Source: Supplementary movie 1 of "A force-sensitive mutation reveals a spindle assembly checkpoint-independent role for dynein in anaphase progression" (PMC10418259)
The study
The authors use gene editing to make single amino-acid changes in the Drosophila dynein heavy chain, the force-producing subunit of a motor that moves along microtubules. They test what each change does in the animal and to the motor itself. One change, S3372C, lies in the microtubule-binding domain.

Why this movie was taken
It is part of the description of S3372C in live embryos at the preblastoderm nuclear division cycles. Two embryos are shown side by side: control and S3372C (embryo from a mutant mother). The panels carry no genotype label; from the caption order, control is left and S3372C right. Jupiter-GFP (green) labels microtubules; the histone His2Av-mRFP (magenta, printed as His H2A-RFP) labels chromatin. Spinning disk confocal, single focal plane, one frame about every 5 s, printed clock (min:s) from 00:00 to 04:33. Scale bar 10 µm. The clocks are not stated to be aligned to the same mitotic stage.

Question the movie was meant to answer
How do microtubules and chromatin look and change over time in control and S3372C embryos?

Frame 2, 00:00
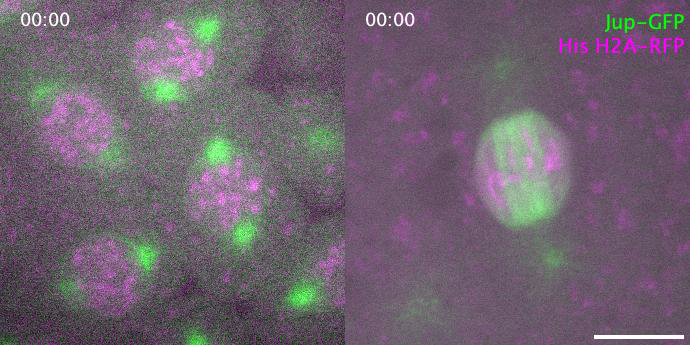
These are syncytial fly embryos, in which nuclei divide rapidly in a shared cytoplasm without cytokinesis, running on maternally supplied proteins; that is why the mother's genotype matters. Each nucleus normally carries two centrosomes, whose microtubules enter as the envelope opens at the poles (PMC4659922), capture kinetochores and align the chromosomes. From other work, dynein helps tether centrosomes to nuclei, focuses microtubule minus ends at spindle poles, and carries checkpoint proteins off attached kinetochores so anaphase can begin. S3372C alters the domain with which dynein grips microtubules, so any of these jobs might suffer.

The control nuclei are in prophase: chromatin is condensing into clumps inside round nuclei in which no Jupiter-labelled fibres are resolved, and compact asters sit against the envelope, on opposite sides where both are in focus. The mutant nucleus is already in mitosis, with microtubule bundles filling a broad, barrel-shaped spindle and chromosomes in a ragged, slanting band around its middle rather than in a tight plate, consistent with late prometaphase or imperfect alignment. Its poles look blunt, and faint Jupiter foci lie about 3 and 5 µm beyond them, probably detached centrosomes, although one focal plane cannot prove that. A third faint aster lies farther off. The two embryos are at different stages, and the lone mutant spindle could reflect nuclear loss, an earlier cycle or imaging depth.

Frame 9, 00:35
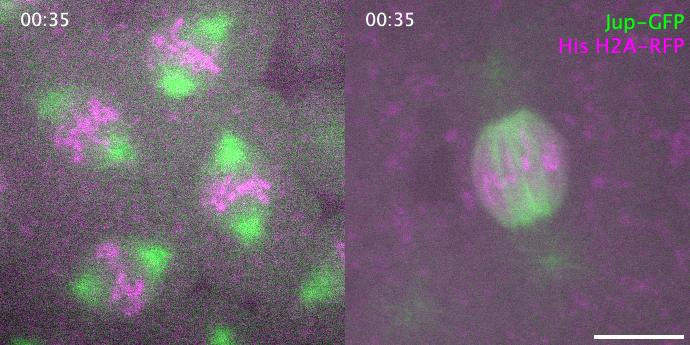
The control nuclei go from prophase to prometaphase within about 35 s. Their chromatin pulls out of the rounded nuclear volume into thick, condensed clumps that gather between the two asters. At the same time the asters enlarge and become wedges pointing at the chromosomes, consistent with the envelope opening near the centrosomes and microtubules growing in to capture kinetochores. The central nucleus leads, forming an uneven band by 00:25, while its neighbours follow slightly later and stay more scattered. This near-synchrony fits shared cytoplasmic Cdk1 activity. The centrosomes stay at the spindle poles throughout.

The mutant spindle keeps its length, about 13.5 µm, and its broad barrel shape. Its chromosomes stay in a broken, slanting band across the middle, with some arms pointing along the bundles; the band narrows a little along the spindle axis, as if alignment were still improving, but no sisters separate. The outlying Jupiter foci stay apart from the poles, and the one beneath the spindle shows faint radiating fibres, strengthening its identification as a detached centrosome. A checkpoint delay is possible, but 35 s is too short to show arrest.

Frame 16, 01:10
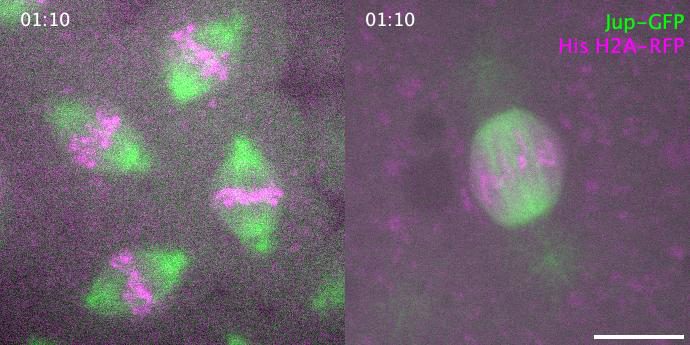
The control nuclei move from prometaphase towards metaphase as microtubules grow in from the polar asters and fill the space up to the chromosomes. In the nucleus that leads, chromatin clumps at different depths along the spindle draw into one tight plate by about 00:55 to 01:00, then hold there while the two microtubule wedges form a diamond with tapered poles. Kinetochore capture and balanced pulling and pushing probably drive this congression. Its neighbours build similar spindles but align later: the lower one still has a clump at the edge of its band, and the left one remains looser. No sister chromatids have separated.

The mutant spindle keeps its barrel outline, and its chromosomes hold a loose, gapped band across the equator, now about as narrow along the spindle axis as those of the later controls but wider across. The spindle looks closer to metaphase than to a scattered prometaphase, without a continuous plate. It is about as long as the leading control spindle but some 10 µm wide rather than 7 and blunter, and the outlying foci stay detached, fitting weak pole focusing and centrosome tethering. Over 70 s without anaphase, while a control goes from prophase to metaphase, is compatible with a mitotic delay but does not yet show one.

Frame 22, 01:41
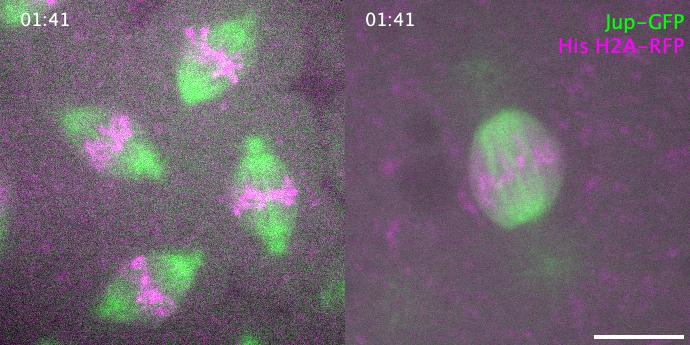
The control nuclei are holding in metaphase or completing alignment, a stage at which spindle forces balance and sister chromatids stay joined until the checkpoint is satisfied. The leading spindle keeps its length while its plate turns from a tight band into a more ragged one, with clumps jutting toward the poles and Jupiter-labelled fibres showing through by about 01:36. Small chromosome movements or a different optical slice could explain this; no two chromatin sets have separated, so it is not yet anaphase. A rounded knob, probably the centrosome, now stands out at each pole but remains joined to the spindle. The neighbours still carry off-plate clumps, and the whole group drifts together, presumably with the shared cytoplasm.

The mutant spindle remains a blunt barrel whose chromosomes hold the same loose equatorial band, broken into clumps with a few arms lying along the bundles. The faint foci stay detached. Its bundles persist, so the spindle is being maintained rather than taken apart. Lack of progress over 100 s fits a delay, but the controls are also pausing now, so this interval adds little evidence.

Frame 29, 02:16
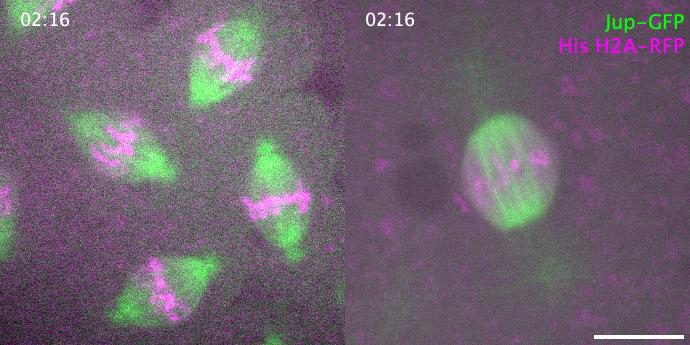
The control nuclei are still in metaphase, with the lagging spindles still adjusting their alignment, so the anaphase trigger has not yet fired. The leading spindle stays about 13–14 µm long while its ragged plate draws back into a compact band by 02:16. The earlier raggedness was therefore not the start of anaphase; small chromosome movements or focus remain the likely causes. Chromatin in the lower neighbour forms a more continuous band, the upper one keeps a branched, slanting band, and the left spindle's chromosomes stay loose. The pole knobs remain attached.

The mutant spindle does not enter anaphase. Its parallel bundles still run to broad ends, while its chromosome band flattens and narrows further along the axis, to about the spread of the leading control's plate, though it is wider and gapped, with a separate clump at one edge. Its similar length and stable bundles suggest that opposing forces still balance even with weak pole focusing. The faint foci remain outside the poles, and the nearer one has moved from about 3 to about 5 µm away. More than two minutes in this metaphase-like state fits a delay, though checkpoint activity itself is not visible. The test will be whether the controls now divide while the mutant remains unchanged.

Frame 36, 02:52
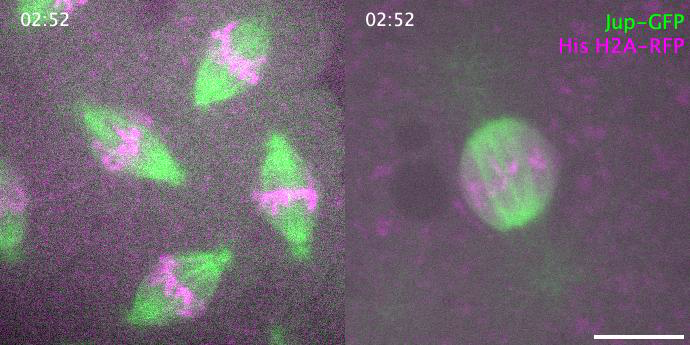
The control nuclei are still in metaphase, with sister chromatids held together and spindle forces balanced, so anaphase has not begun in any of them. The leading nucleus has kept a plate for almost two minutes, and its chromatin stays in one compact band midway along a spindle of nearly constant length. In the left spindle, which lagged most, the chromatin draws into a smaller cluster with one trailing loop, while microtubule fibres become more distinct, the poles taper and the visible length grows by nearly a micrometre. Late congression or a change in spindle tilt could explain that. The other neighbours keep irregular bands. The spindles keep drifting together, presumably carried by the shared cytoplasm.

The mutant spindle also holds steady: its barrel of bundles persists, and its chromosomes keep a narrow but gapped equatorial band. The focus beyond one broad end has receded to over 6 µm from its pole. The mutant has now gone 2 min 52 s without anaphase. Because the controls are waiting too, stability alone does not distinguish the genotypes; the stronger contrast is between a compact plate on focused spindles with attached centrosomes and a wide, broken band on a blunt one.

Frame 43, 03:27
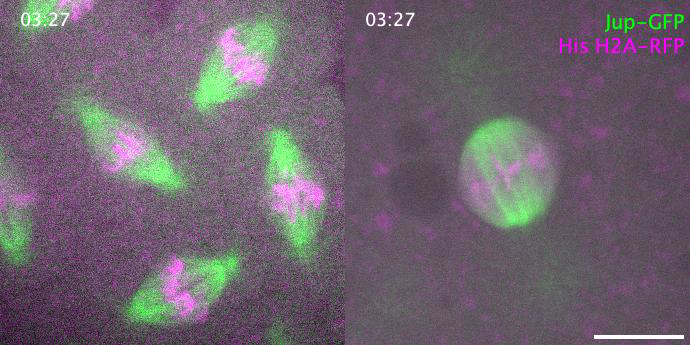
The control nuclei are probably entering anaphase, when securin and cyclin B destruction frees separase to cut the cohesin holding sister chromatids together. The leading plate is still tight at 03:02, thickens along the spindle axis from about 03:07 to 03:17, and by 03:27 has loosened into clumps reaching toward both poles, with Jupiter-labelled fibres between them. The lower nucleus's band also begins to widen along its axis from about 03:17, and the left and upper chromatin loosens slightly by 03:27, as a shared cytoplasmic trigger would predict. The leading spindle's length barely changes, so any early separation would be chromosome-to-pole movement rather than spindle elongation. However, no clear gap divides two chromatin sets, and similar raggedness reversed earlier, so plate tilt or focus remains possible.

The mutant spindle remains a broad barrel, and its chromosomes form their flattest band so far, still gapped but lying across the equator, with no sister separation. Poor alignment alone therefore looks less able to explain the wait. The faint asters are now about 6 µm beyond the poles. If the controls now complete segregation, the case for a mutant delay will strengthen considerably.

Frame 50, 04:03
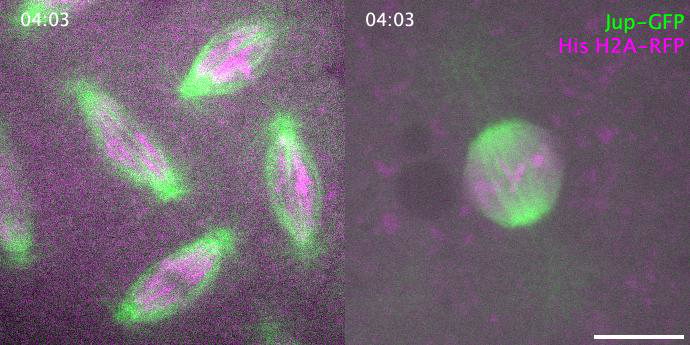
The control nuclei enter anaphase almost together, so the loosening of the leading nucleus's plate at 03:27 was probably its start. Between about 03:38 and 03:58, chromatin in all four well-framed spindles changes from a crosswise band into strands along the spindle axis, as expected when cohesin is cut and kinetochores move poleward with chromosome arms trailing. By 04:03 the lower nucleus has a gap opening between two chromatin sets; the others remain drawn out without a clean gap. Spindles lengthen by only about a tenth, so chromosome-to-pole movement probably dominates. Jupiter-labelled wedges give way to an outer sheath around the chromatin, consistent with kinetochore fibres shortening while other microtubules persist. The synchrony fits a shared cytoplasmic trigger.

The mutant spindle stays a blunt barrel with detached asters, and its chromosomes hold a broken band at the equator without separating; its bundles blur, perhaps through focus. Four minutes in a metaphase-like state, while controls go from prophase to anaphase, strongly supports a mitotic delay or arrest at or just before anaphase onset, possibly checkpoint-mediated.

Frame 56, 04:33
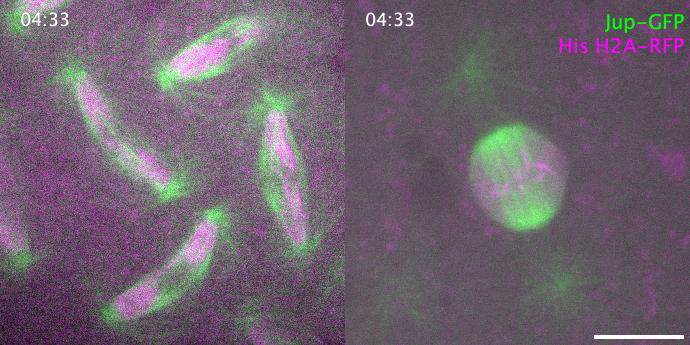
The control nuclei carry anaphase towards its end, with sister chromatids pulled apart to opposite poles. In the lower spindle the gap seen at 04:03 widens steadily until two compact chromatin sets lie about 8–9 µm apart, close to the poles. The left spindle's chromatin also concentrates towards both ends; the right one still has strands across its middle, and the upper one shows mainly one set, probably because it is tilted. The well-framed spindles lengthen from about 16 to 17–18 µm, narrow and in places bow. In the lower spindle this elongation accounts for about half of the added distance between the sets, so anaphase B sliding probably now works alongside chromosome-to-pole movement. Microtubules persist between the separating sets, while fibres splay from the poles as astral arrays grow, as expected when Cdk1 activity falls.

The mutant spindle remains a blunt barrel, its chromosomes still in a loose equatorial band without segregation. Radiating asters become clear about 6–7 µm beyond both poles, strongly supporting detached centrosomes that still nucleate microtubules; the chromatin pattern shifts at the same moment, so a change of focus probably explains the clarity. This fits impaired dynein-dependent tethering and a prolonged metaphase-like delay or arrest. Whether weak chromosome attachment or failed checkpoint-protein removal sustains it cannot be seen here, and this is one spindle.

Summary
In the syncytial embryo, nuclei divide in shared cytoplasm on maternal proteins, so a mother's dynein mutation acts directly on these spindles. The control nuclei go from prophase (00:00) through prometaphase (about 00:35). The leading one forms a tight plate by 00:55–01:00 and its neighbours align later. All wait in metaphase; the leading spindle stays 13–14 µm long. Plates loosen from about 03:07–03:27, and chromatin draws out along the spindles nearly together by 03:38–04:03. By 04:33 the lower spindle has two sets 8–9 µm apart, well-framed spindles have lengthened by about a quarter since 03:27, and astral fibres splay from the poles. Such synchrony fits a shared cytoplasmic trigger. Centrosomes stay at the poles throughout.

The S3372C spindle is already mitotic at 00:00. For 4 min 33 s it remains a blunt barrel and never segregates its chromosomes. They are not scattered: a ragged, slanting band across the middle narrows over the first two minutes to roughly the axial spread of a control plate, though it stays wide and gapped. This looks like a loose metaphase that does not proceed to anaphase. Faint asters lie beyond both ends and are clearest at 04:33. Dynein probably fails to tether centrosomes and focus poles here; a checkpoint-sustained delay is likely but was not measured.

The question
Largely answered for appearance, not for cause. Control microtubules build tapered spindles with attached centrosomes, and chromatin condenses, aligns and segregates (00:00, 01:10, 02:16, 04:33). In S3372C, microtubules form a persistent barrel with broad poles and detached asters, and chromatin stays condensed in a loose equatorial band (00:00, 02:16, 04:03; asters best at 00:00 and 04:33). Mitotic entry was not seen, the clocks may not be aligned, and this is one spindle in one focal plane. The paper's companion movies extend it: another mutant spindle stays bipolar without anaphase for 11 min while control nuclei complete mitosis, supporting a long arrest. That spindle tapers and keeps its Asterless-labelled centrosomes within about 1–2 µm of its poles, so blunt poles and distant centrosomes vary and may not be needed for the arrest. In a third mutant spindle, kinetochores lie in two rows across the equator, as bioriented sisters would, and carry dynein for over 6 min; in a fourth, Rod persists at kinetochores and along fibres. These fit faulty progress into anaphase more than failed chromosome capture, but do not prove checkpoint signalling.

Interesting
First, the mutant's two asters seem to move apart, from roughly 22 to 26 µm, while the spindle shortens slightly and rounds. Their line and the spindle axis both rotate by about 8°, and faint fibres reach from one pole towards its aster, so they may still be loosely linked. Growing asters or cytoplasmic forces may widen the gap. Confidence is low to moderate, given the focal changes; tracking a centrosome marker in three dimensions would test it.

Second, the barrel keeps dense microtubules although its centrosomes are detached. Chromatin- or augmin-dependent nucleation, known in fly embryos (PMC4659922), may sustain it, perhaps within a persisting spindle envelope, since its outline is smooth. I am confident that it persists, but unsure why. Envelope markers, augmin depletion and microtubule regrowth after cold would help.

Third, only one spindle occupies the mutant field, where the control holds several, and an extra faint aster lies about 20 µm from it and stays there throughout. Earlier division failure, nuclear loss or free centrosomes could explain this, as could an earlier cycle or different depth. Confidence is low; whole-embryo nuclear and centrosome counts from the first cycle would decide.

